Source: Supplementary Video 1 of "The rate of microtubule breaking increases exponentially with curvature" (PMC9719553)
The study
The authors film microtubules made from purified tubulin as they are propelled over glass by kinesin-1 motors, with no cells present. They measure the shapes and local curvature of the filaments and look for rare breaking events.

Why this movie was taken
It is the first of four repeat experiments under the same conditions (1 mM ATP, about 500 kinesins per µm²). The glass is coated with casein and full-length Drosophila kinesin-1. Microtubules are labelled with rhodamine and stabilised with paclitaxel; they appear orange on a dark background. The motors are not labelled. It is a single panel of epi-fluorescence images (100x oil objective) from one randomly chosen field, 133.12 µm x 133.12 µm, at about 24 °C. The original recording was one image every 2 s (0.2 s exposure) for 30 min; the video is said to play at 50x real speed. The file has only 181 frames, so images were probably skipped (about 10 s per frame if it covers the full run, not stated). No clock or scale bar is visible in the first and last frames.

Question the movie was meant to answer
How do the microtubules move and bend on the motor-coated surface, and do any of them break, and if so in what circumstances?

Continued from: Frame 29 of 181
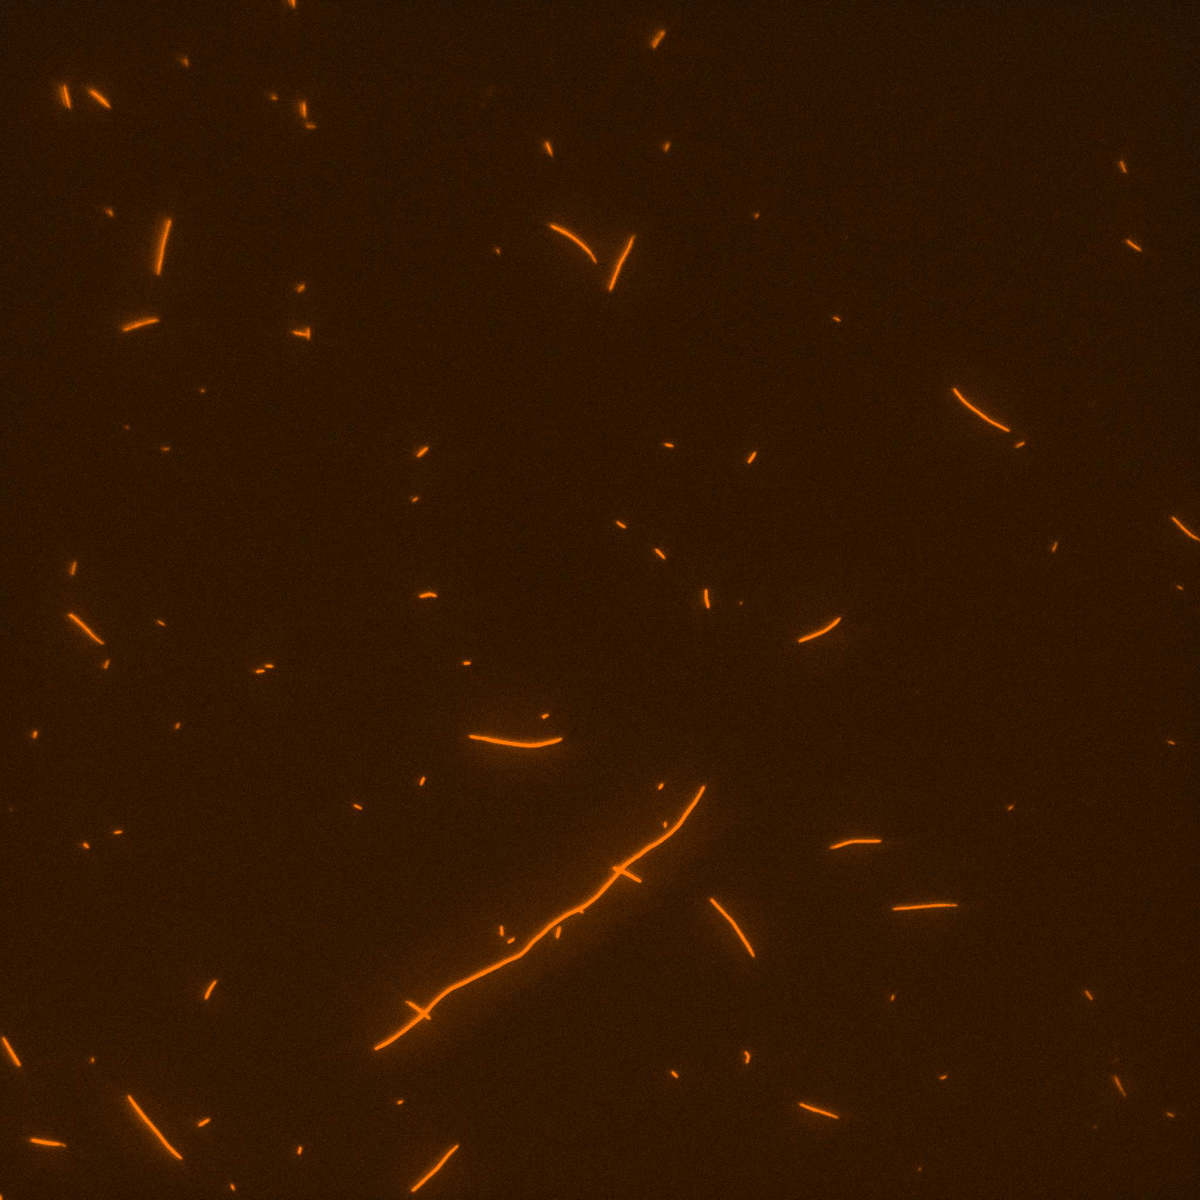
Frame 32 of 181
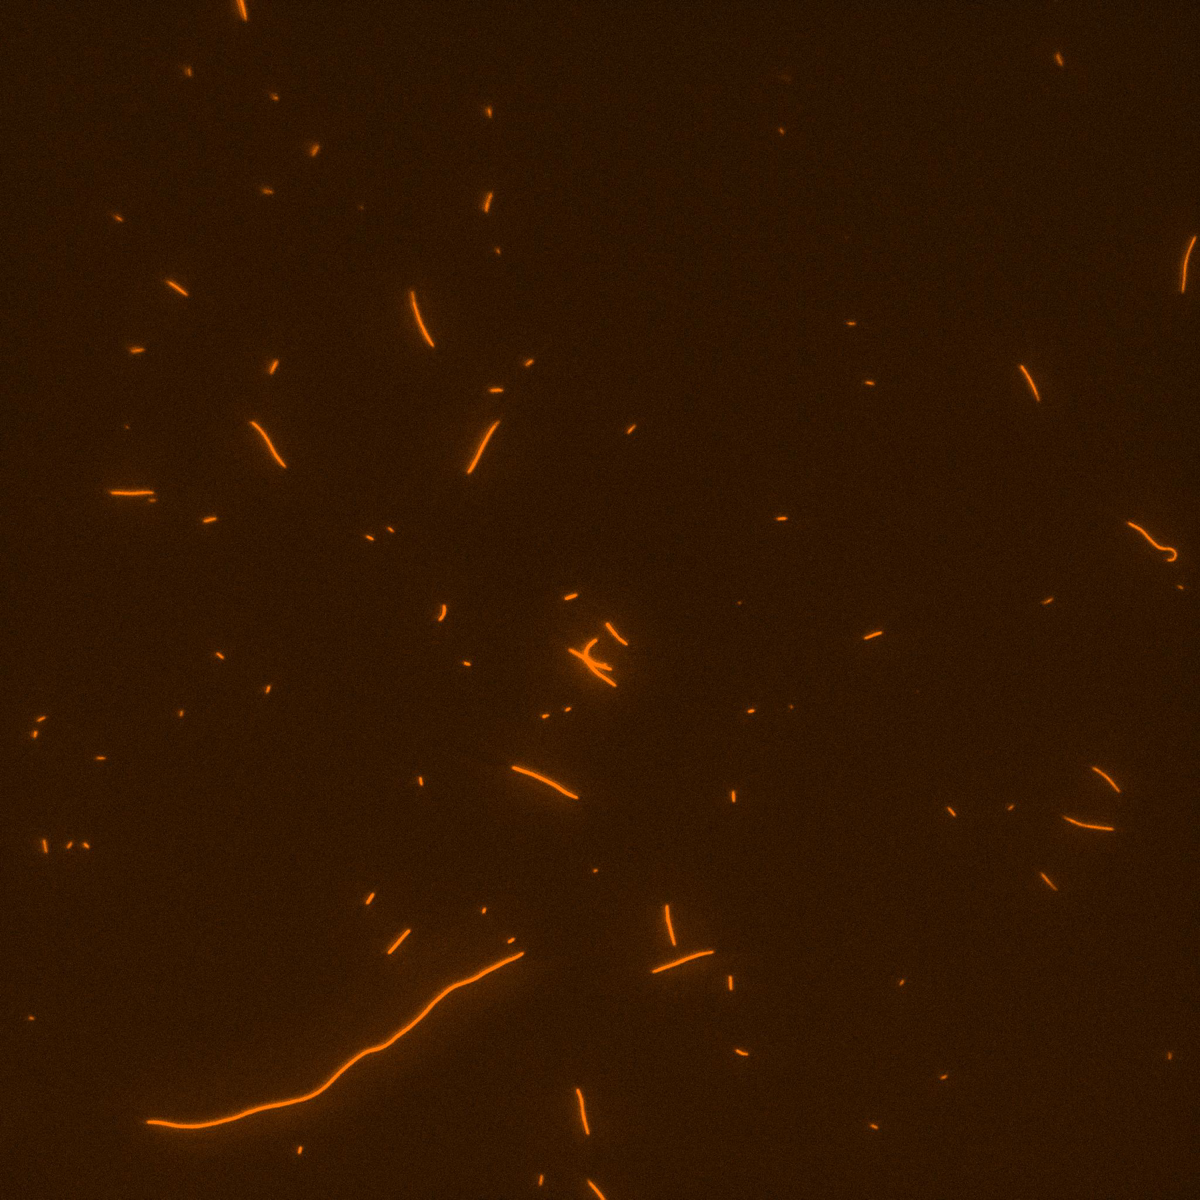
The kinesins have probably produced the first break seen so far, during a chance encounter with a second filament. The 10 µm microtubule's front swung through more than 90° beside an oncoming microtubule of about 5 µm, leaving a sharp bend near its middle, about 5 µm from the rear, with the other filament's tip almost touching it. One frame later the site holds a hooked filament of about 5 µm, a straight one of about 6 µm and a separate 3 µm piece. Their summed length matches the original two, and no nearby 3 µm filament could have supplied the piece. Probably motors kept pushing the shaft through the bend while contact hindered the front, until the lattice failed there. Overlap makes identities uncertain, so separation of the pieces must confirm this.

Severe bending alone is not enough: near the right edge, a filament of about 7.5 µm has a hooked tip, radius below 1 µm, with no obvious length loss.

The longest microtubule advanced about 27 µm at both ends, intact after its crossings. A filament that briefly met its tail, mimicking a corner, glided away.

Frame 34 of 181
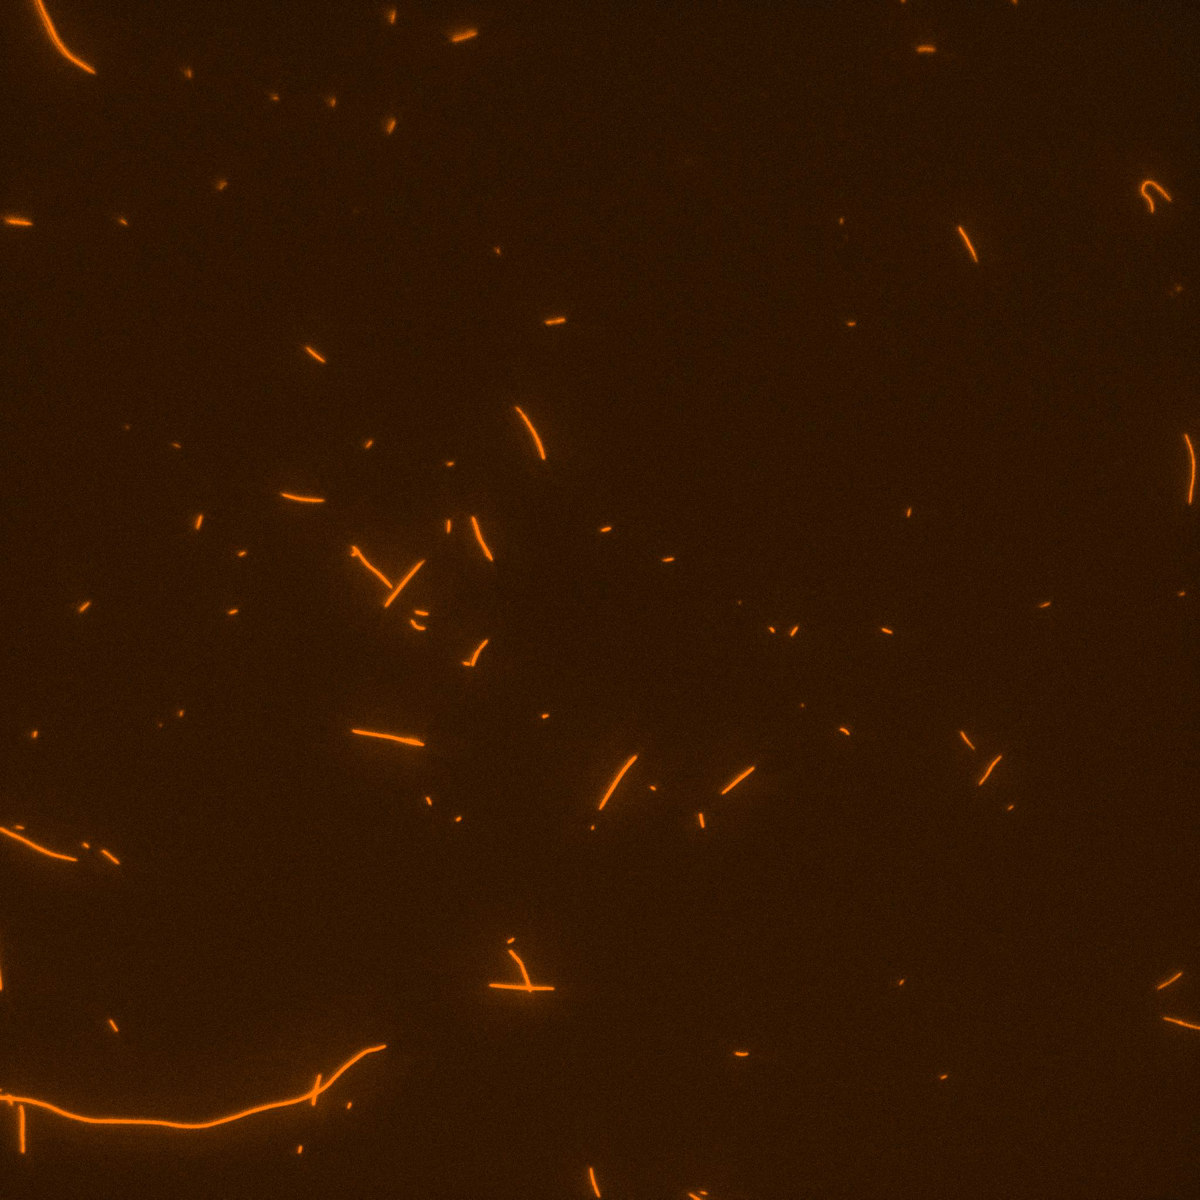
The motor-driven break is now well supported, because the three pieces have separated and each glides independently. The filaments of about 5 and 3 µm head back across the field, and the third, now fully visible at about 7 µm, goes the opposite way. The 7 and 3 µm pieces add up to the original 10 µm microtubule, while its 5 µm partner stayed whole. The bend had about 5 µm of shaft behind it when last seen, so motors probably fed some 2 µm more through it before the lattice gave way 3 µm from the rear. The 3 µm piece's apparent foot is a pinned fragment beneath it.

The 7 µm piece then turned through about 100° and straightened without losing length. Near the right edge, the hook-tipped filament probably ran through its own hairpin, radius below 1 µm, and emerged as a 7–8 µm arc. Tight curvature can therefore be survived; contact with another filament probably added to the load in the one that broke. A newly entered filament has just made a similar hairpin and is still continuous.

The longest microtubule keeps its pace through another crossing, its front now leaving the field.

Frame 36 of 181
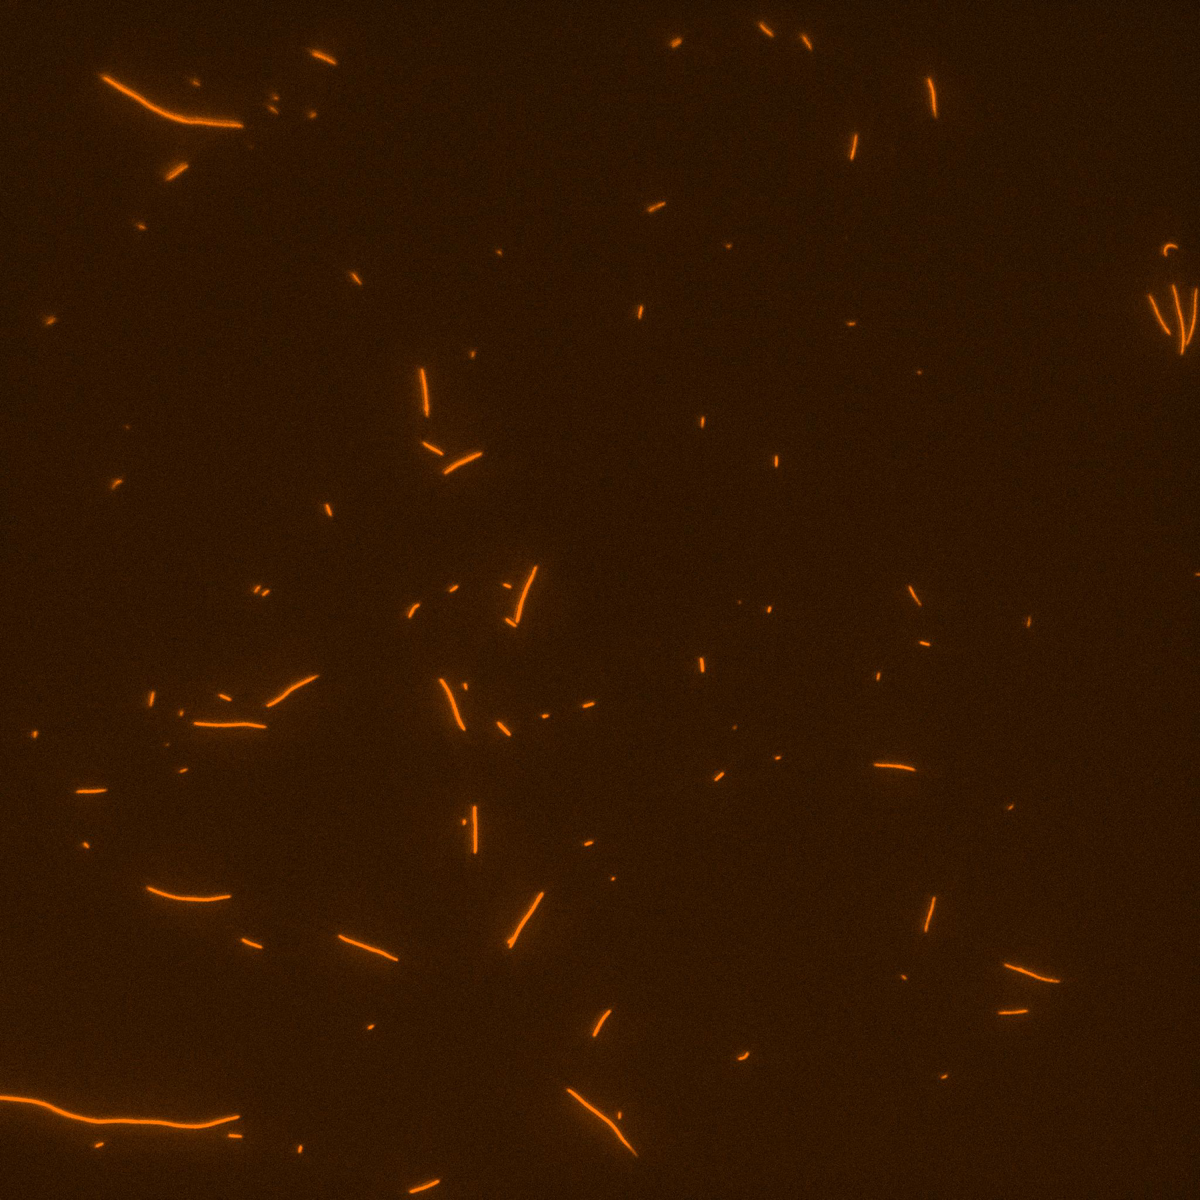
Kinesin forces have now broken a second microtubule, the newly entered one that had folded into a hairpin near the right edge, and this time apparently without a partner. One frame ago it was a continuous, doubly curved filament of about 7 µm whose leading end was curled into a hook less than 1 µm in radius. Now a hooked piece of about 2 µm stays close to that site, and a straight piece of about 5 µm lies farther along the path. Their lengths add up to the original. The straight piece sits where the rear of the filament should be after one frame of ordinary gliding, and no other filament was close enough to have reached that place. The front was therefore probably caught, and motors behind pushed until the lattice failed at the bend, releasing the rear to glide on.

Two parallel filaments of about 7 µm were approaching from roughly 10 µm away and are still about 4 µm short of the hook, so contact with them is unlikely to have caused the break. Contact is thus not always needed; a caught tip and a tight bend may suffice.

Elsewhere, crossed filaments of about 7 and 5 µm separated at unchanged length, so ordinary crossings remain harmless.

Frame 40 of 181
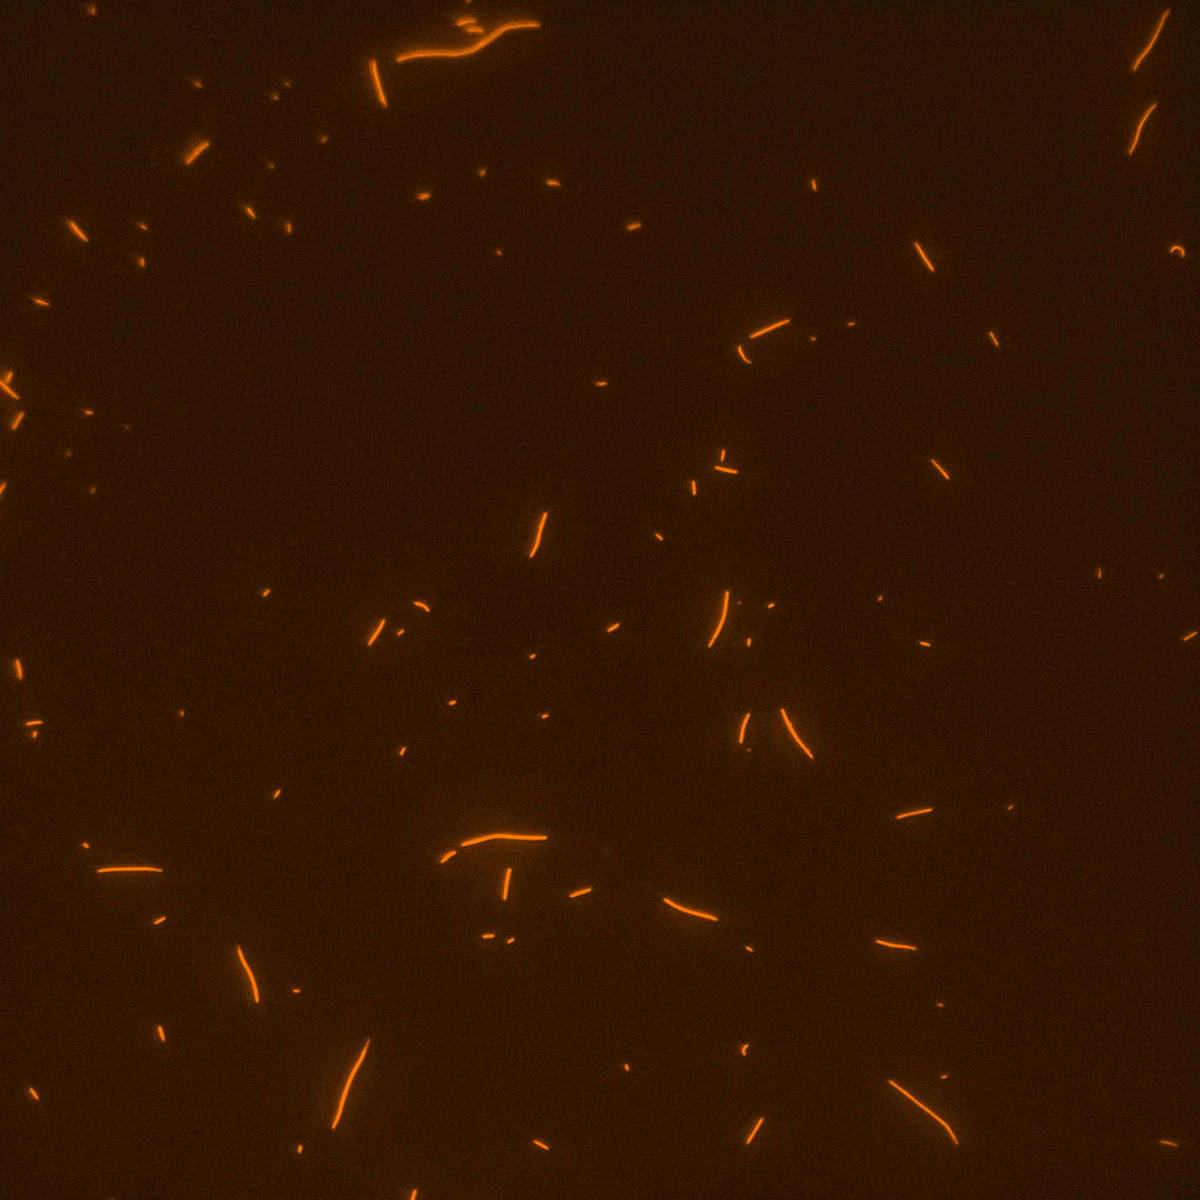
The kinesins have wound a whole microtubule into a ring without breaking it. A filament of about 7 µm near the lower left stopped advancing at its tip while its rear kept coming, and at frame 39 it was a closed loop roughly 2 µm across. It then unrolled and glided on, straight and still about 7 µm long. Probably the tip caught briefly and motors behind spooled the shaft around it. I see no partner before it coiled. Curvature at a radius near 1 µm is therefore survivable, so a caught tip and a tight bend make breakage possible without making it certain.

The 2 µm hook left by the second break has stayed in place near the right edge, curled and shifting only slightly, which fits a front end that is still caught. Its 5 µm partner glided on toward the right border and was leaving the field at frame 37, as expected of the freed rear part.

The 48 µm microtubule left the field intact, and a 10 µm filament crossed two others and turned sharply without shortening. I see no new break.

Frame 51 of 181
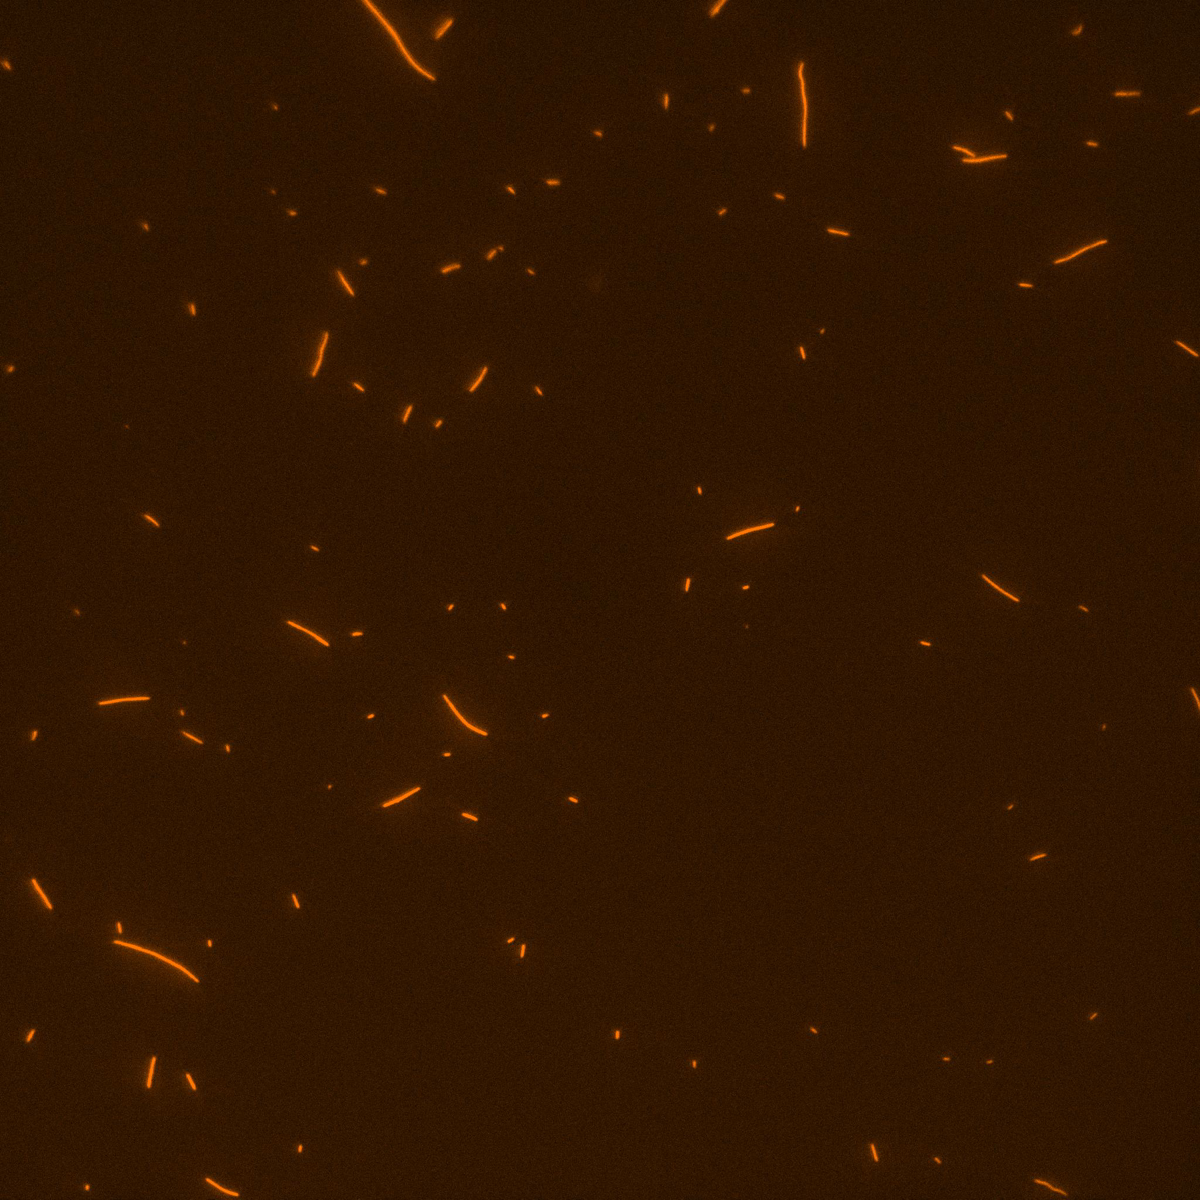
The kinesins hold another microtubule in a ring, this time for several frames rather than one. Near the upper right edge a gliding filament of about 5.7 µm had its tip caught in a small hook at frame 41. From frame 42 to 48 (about a minute if frames are 10 s apart) it was coiled into a loop about 2 µm across, and at frame 49 it had opened to a hook. Motors behind the stalled tip probably kept the shaft coiled until the trap let go. At frame 50 a straight filament of about 6 µm lay one frame's travel ahead of the hook's free end, gliding toward the right border, so the ring probably unwound without losing length.

A filament of about 5 µm also crossed the ring at its normal pace, leaving it coiled. Tight curvature plus brief contact is therefore insufficient for breakage; a firmer hold on the tip or a lattice defect may be needed.

Elsewhere, 9 and 10 µm microtubules crossed much of the field at about 9 µm per frame without shortening. The pinned 2 µm hook was gone at frame 46, when a straight piece of similar length lay close by, so it too probably freed itself. I see no clear break.

